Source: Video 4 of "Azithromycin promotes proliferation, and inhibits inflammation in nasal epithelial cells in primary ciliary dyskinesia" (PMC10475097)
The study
Primary ciliary dyskinesia is a genetic disorder of motile cilia. The authors take nasal brushings from healthy donors and from patients with mutations in DNAH5, DNAH11 or CCDC39, grow the cells as basal cells or as a multiciliated epithelium at an air-liquid interface, and test cytokine production and proliferation with lipopolysaccharide and azithromycin.

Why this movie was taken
Cultures were differentiated for about 21 days and then checked for multiciliated cells and ciliary motility; one representative recording is given per donor. This one is the CCDC39 donor (c.357+1G>C listed for both alleles); the other three are wild type, DNAH5 and DNAH11. It is greyscale high-speed video microscopy, a single panel, 41 frames of 640 by 480 pixels. No fluorescent marker is described. Frame rate, scale and any treatment of this sample are not stated, and the frames carry no labels.

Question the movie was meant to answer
Are cilia present on these cultured cells, and do they move, and if so how?

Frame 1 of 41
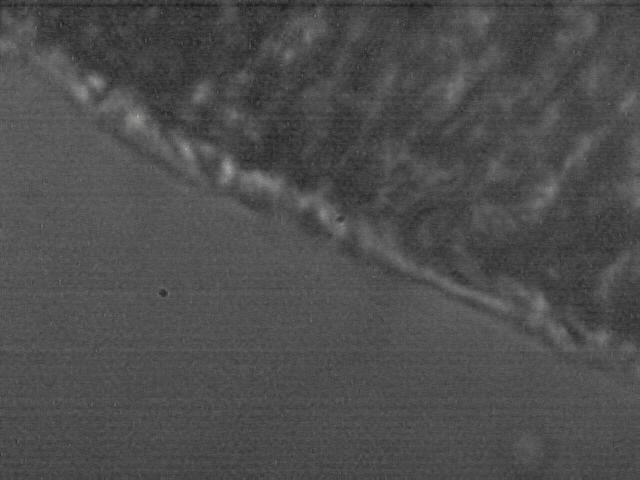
This is a sheet of cultured human nasal epithelium seen at its free edge, with cell-dense tissue on one side and clear medium on the other; unlabelled cells show only by how they bend light. After about 21 days at an air-liquid interface, basal cells normally give rise to secretory cells and multiciliated cells, the latter bearing a couple of hundred motile cilia on the apical face. In each healthy cilium, dynein arms slide neighbouring microtubule doublets, and the nexin-dynein regulatory complex and radial spokes turn that sliding into a coordinated bend that propels mucus. CCDC39, with CCDC40, forms the ruler that sets the 96-nm spacing of inner dynein arms and regulatory complexes. This donor's variant hits a splice donor site on both listed alleles, so functional protein is probably scarce. In other CCDC39 patients, outer arms remain but axonemes are disorganised, and cilia are mostly immotile or beat stiffly with small amplitude.

Here the tissue border is intact and uneven, with refractile bumps that are probably apical cell surfaces, and a thin, hazy rim lies just outside them. That rim could be a short ciliary fringe, but no individual cilia are resolved, and an out-of-focus edge would look similar. One frame cannot show motility; later frames must reveal whether the rim moves independently of the tissue.

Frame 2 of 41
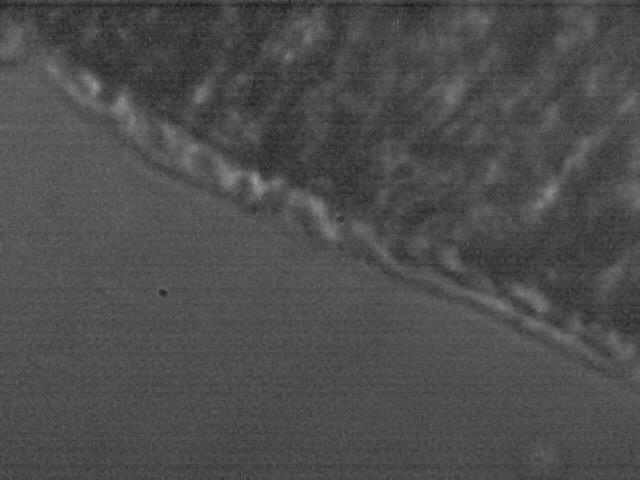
The border of the epithelium is moving on its own, which makes motile cilia the likeliest explanation. Between consecutive frames the bright patches along the edge change shape and position, and the outer contour is redrawn, while larger features deeper in the tissue, such as the long oblique streak, stay nearly in place. A whole-sheet shift or refocus should have altered both, and cell crawling would normally be too slow at high-speed frame intervals.

I earlier called the refractile bumps apical cell surfaces; some are more probably bundles of cilia caught at different bend positions. If so, some dynein still generates force here. Retained outer arms could do that even without the CCDC39 ruler, as reported in other patients, although passive dragging by neighbouring cilia is possible. A faint body in the medium also shifts slightly, but this cannot establish directed flow. Two frames do not reveal frequency, waveform or coordination, so motion here does not mean normal beating.

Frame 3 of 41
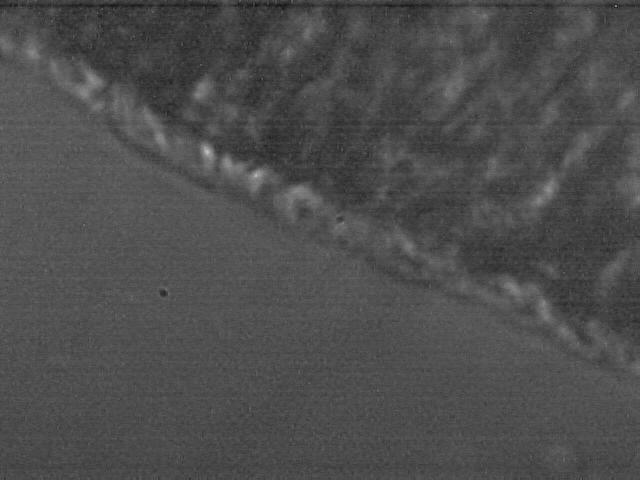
Cilia along almost the whole visible border have changed position again, so the movement is sustained and spread over many cells rather than limited to one active patch. The fringe that was a fairly continuous band has broken into separate bright tufts and an arched one, while further along the border a smooth double line has become patchy. Structures deeper in the tissue hardly move, which again argues against stage drift or refocusing.

Neighbouring stretches change differently, so their cilia are probably at different phases of bending. That could reflect a travelling wave or poor coordination between cells, and three frames cannot separate the two. The pattern is so thoroughly redrawn that no tuft can be followed reliably, so stroke direction and amplitude stay unknown. Dynein probably still drives bending in this CCDC39 culture, perhaps through retained outer arms. Over the three frames the faint body in the medium has moved by more than its own width, mainly along the border. That is compatible with local flow, but a single body could also be drifting passively.

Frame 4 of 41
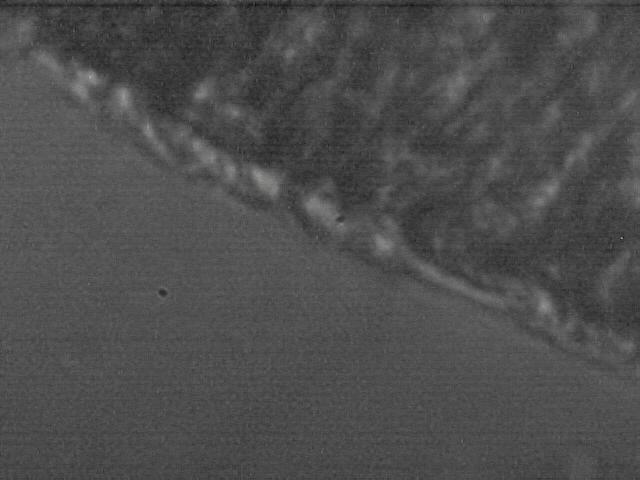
Cilia along the border have swung into yet another arrangement, with a compact bundle where the arched tuft stood, although no tuft can be matched from frame to frame. The patchy stretch beyond it is again one smooth line spanning what are probably several cells. A similar line lay there in frame 1 and, doubled, in frame 2. Cilia swept to a common angle could produce it, perhaps through fluid coupling, but so could a standing outline of the apical surface or fringe that moving cilia sometimes hide. The line is therefore weak evidence of local coordination and none of a metachronal wave.

The changes extend across much of the fringe's depth, so the bending may not be confined to tiny twitches, but no shaft can be traced to measure amplitude. The faint body in the medium has moved again, roughly parallel to the border, which fits cilia-driven flow but could be drift. Two small dark specks stay fixed, even where cilia move around one; the recordings of the DNAH5 and DNAH11 donors show the same two in the same places, so they are dirt in the optics and say nothing about flow.

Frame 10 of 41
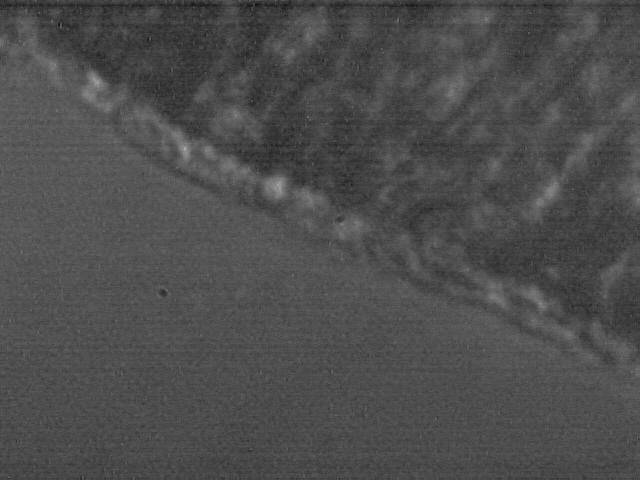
The fluid beside the epithelium is streaming along the border, and the cilia keep moving with no visible stretch stopping and no narrowing of the fringe. The faint body followed since frame 1 held its heading, nearly parallel to the border, until it left the field after about frame 6. Several smaller, fainter bodies have since moved the same way at similar or lower speeds. A shared heading makes diffusion unlikely, but either ciliary pumping or a background current could carry them.

The smooth line was visible at frames 5 and 6, was less continuous at 7 and 8, stood out strongly at frame 9 and is now patchy. It keeps returning to nearly the same position, so part of it is probably a standing outline of the apical surface or fringe that bending cilia cover and uncover. It is therefore weak evidence for coordination. No tuft can be followed along the edge, and sampling that is coarse relative to the beat could disguise frequency and direction.

A patch just inside the border also changes shape while surrounding tissue holds still, probably because cilia on a cell facing the viewer are moving there. Persistent motion shows residual motor function, presumably without CCDC39's normal ruler, but not an effective waveform.

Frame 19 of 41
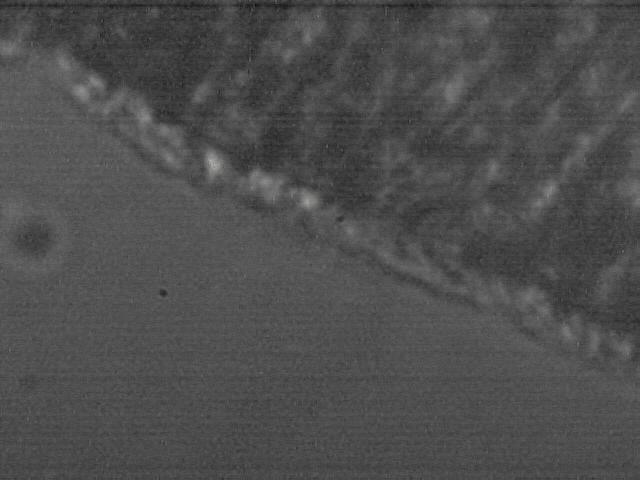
Fluid near this epithelium is still streaming along the border, and a large body now makes it plain. This rounded, out-of-focus body, perhaps a shed cell or mucus clump, entered the medium around frame 17 and has advanced roughly parallel to the border, while the tissue stays in place. A fainter body close behind it and a small one farther out have the same general heading, as did the faint bodies before them. Something this large would hardly diffuse that quickly, so it is probably being carried. The shared heading still cannot separate ciliary pumping from bulk drift of the medium.

The cilia remain active along the whole visible border, with no clear loss of fringe depth or newly still stretch. The smooth line has been hidden and uncovered more than once over the same cells: it was broken up at frame 17 and clear at frame 18. Its fixed position fits a standing outline masked by moving cilia at least as well as a shared bend. Residual dynein activity presumably sustains the beating, but the stroke itself remains unresolved, so neither normal waveform nor effective mucus clearance is shown.

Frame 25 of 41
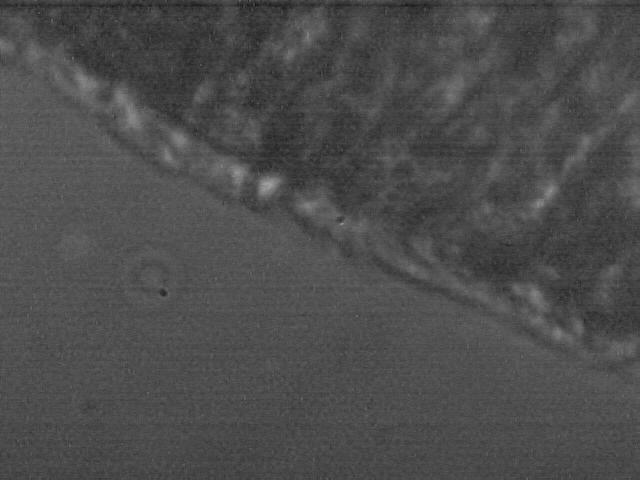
The fluid beside this epithelium continues to stream in one direction, so transport rather than diffusion explains the moving bodies. Since frame 19 the large rounded body has advanced along about a fifth of the visible border, converging slightly toward it. A fainter body behind it and a small one farther out in the medium have moved the same way at roughly half its speed. The fainter body lies about as far from the border as the large one, so distance from the edge alone does not set speed; different depths in the flow probably contribute. Ciliary pumping or an external current could each give such unequal speeds. The large body also fades from dark into a paler ring, so it is probably changing depth.

The fringe keeps its depth, and tufts are redrawn along the whole border while deeper tissue holds still. Residual dynein, probably in retained outer arms, may therefore move fluid despite the CCDC39 defect; partial correct splicing is a more speculative contributor. Moving watery medium is easier than moving viscous mucus, and stroke shape remains unresolved, so this does not establish normal clearance.

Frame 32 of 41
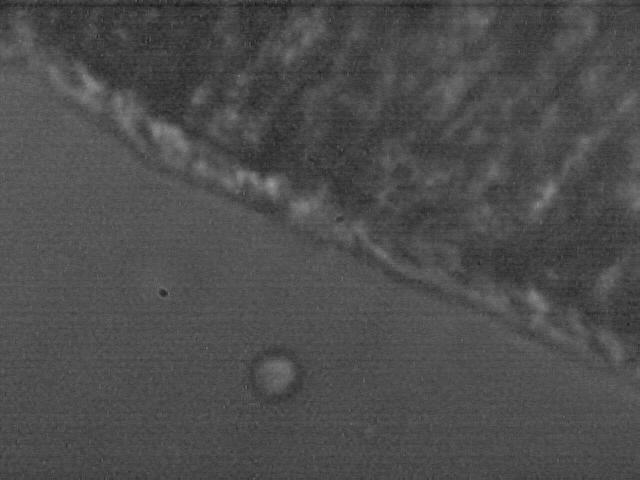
The cilia along this border are still beating, and fluid beside them still streams in the same direction along the epithelium. The fringe keeps its depth and tufts are redrawn along it, so the movement shows no sign of tiring. Over the last few frames the smooth line has stayed close to one position while the tufts changed, with only brief gaps, which favours a standing outline over a repeatedly shared bend.

The large body has turned from the pale ring into a clear, bright disc, which again suggests a change of depth. It has kept its speed along the border but has edged outward, so its earlier convergence was not steady drawing-in by the cilia. The fainter body behind it still travels at about half its speed, and a small one just ahead of it moves somewhat more slowly than it does. Depth within the flow probably contributes to each body's speed.

Ciliary pumping remains a likely driver, but background current is not excluded. Sustained motion despite the CCDC39 variant still leaves waveform and mucus clearance untested.

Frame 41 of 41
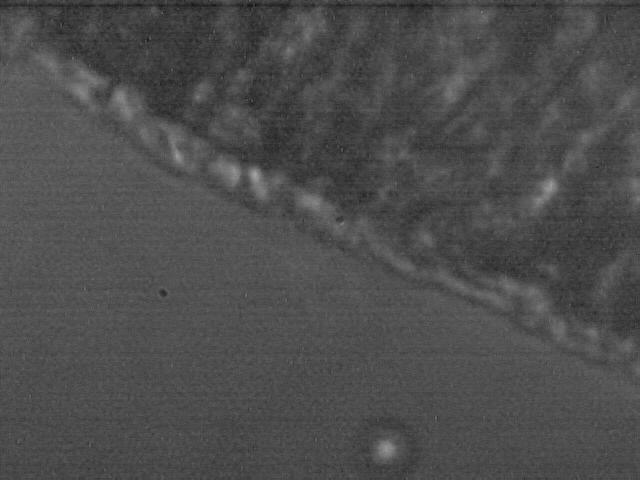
The cilia beat to the end of the recording, so they remain motile in this CCDC39 culture. Tufts along the upper part of the border are redrawn between successive frames, while deeper tissue stays put and the fringe keeps its depth. Further along, moving tufts covered part of the smooth line at frame 36, after which it persisted, only thickening, doubling or bending. It probably outlines the fringe or apical surface in part, so it says little about coordination.

The large body kept moving along the epithelium, but it veered outward and slowed by roughly a third. Its smaller, brighter core probably reflects a changed depth, not shrinkage. The fainter body behind it, until it became too dim to follow, drew nearer the border instead. The flow is therefore not uniform: bodies at different places or depths follow diverging paths. Cilia stirring a confined chamber could do this, and so could a background current around uneven tissue.

Residual dynein activity, presumably via outer arms, is the simplest explanation for the ciliary movement. Stroke shape and frequency remain unresolved, so the movie shows motile cilia, not normal beating or mucus clearance.

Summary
This sheet of cultured nasal epithelium carries what are very probably motile cilia along its free border. In healthy cilia, dynein arms slide microtubule doublets, and CCDC39 helps set the 96-nm spacing of inner dynein arms and regulatory complexes that shapes the bend.

From frames 1 to 3 the fringe rearranged into separate tufts while deeper tissue stayed nearly still. It kept changing through frames 10, 25 and 41 without losing depth. The kymograph shows the same at one site: the fringe brightens, dims and shifts almost every frame, with no steady period, while its location stays fixed. A smooth line further along is covered and uncovered at nearly the same position, so it is probably in part a standing outline of the fringe or apical surface.

Fluid streamed along the border in one general direction from the first frames. A faint body held this heading until it left the field after about frame 6, and smaller bodies followed. A large body entered around frame 17 and travelled along the border until frame 41, finally veering outward and slowing by roughly a third. Ciliary pumping may contribute. Retained outer dynein arms probably power the ciliary movement. Real times are unknown.

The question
The movie answers this partly. Cilia are very probably present and moving: frames 1 to 3 show the fringe changing independently of the tissue, and frames 10, 25 and 41, with the kymograph, show that the movement lasts throughout. Individual shafts are never resolved, so cilia are inferred from the fringe and its motion.

How they move is mostly unanswered. The moving part of the fringe has no positive resemblance from one frame to the next (correlation about -0.1), so sampling is probably coarse relative to the beat. Stroke shape, amplitude and frequency cannot be measured. Neighbouring sites keep a weak phase order along the border, stronger than in the same frames shuffled, which suggests some local coordination. Coarse sampling leaves its direction of travel ambiguous, so a metachronal wave is not shown. Motion is not proof of normal beating. The paper's other three recordings, the healthy one included, change far less per frame, so frame intervals may differ and the donors cannot be ranked from them.

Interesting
First, movement spans the visible border despite a CCDC39 splice-donor variant on both listed alleles. Some motion is expected: other patients have uncoordinated, stiff beating of reduced amplitude with outer arms retained [PMC11274998], though one had no motility [PMC11762904]. Its extent is more surprising. Cultures from patients with CCDC40 variants, which disable the same ruler, showed beating over less than 1% of their area, against 18-29% in healthy cultures [PMC13703304]. This field may have been chosen for its activity. Outer-arm activity without the ruler could explain the motion; partial correct splicing is a guess. I am confident of motion, unsure of cause. RT-PCR, CCDC39 and GAS8 staining, electron tomography and mapping the whole insert would help.

Second, many bodies travel in one general direction from start to end. Weakened cilia might still pump watery medium, but cultures from donors with inner-arm and microtubule defects moved beads at only 0.14 µm/s, against 4.19 µm/s in healthy ones, after mucus had been left to build up [PMC13703304]. Bodies also drift together in this paper's DNAH5 recording, where most of the border barely changes. I am confident of flow, unsure of its source. Tracer beads, before and after stopping the cilia in the same chamber, would separate pumping from background current; added mucus would test load.

Third, tufts dominate the upper border while the smooth line recurs further along. Cells may differ in ciliation, beat angle or waveform, though focus and border orientation could cause this. My confidence is low. Faster imaging at higher magnification, then axonemal staining of the same cells, would test it.

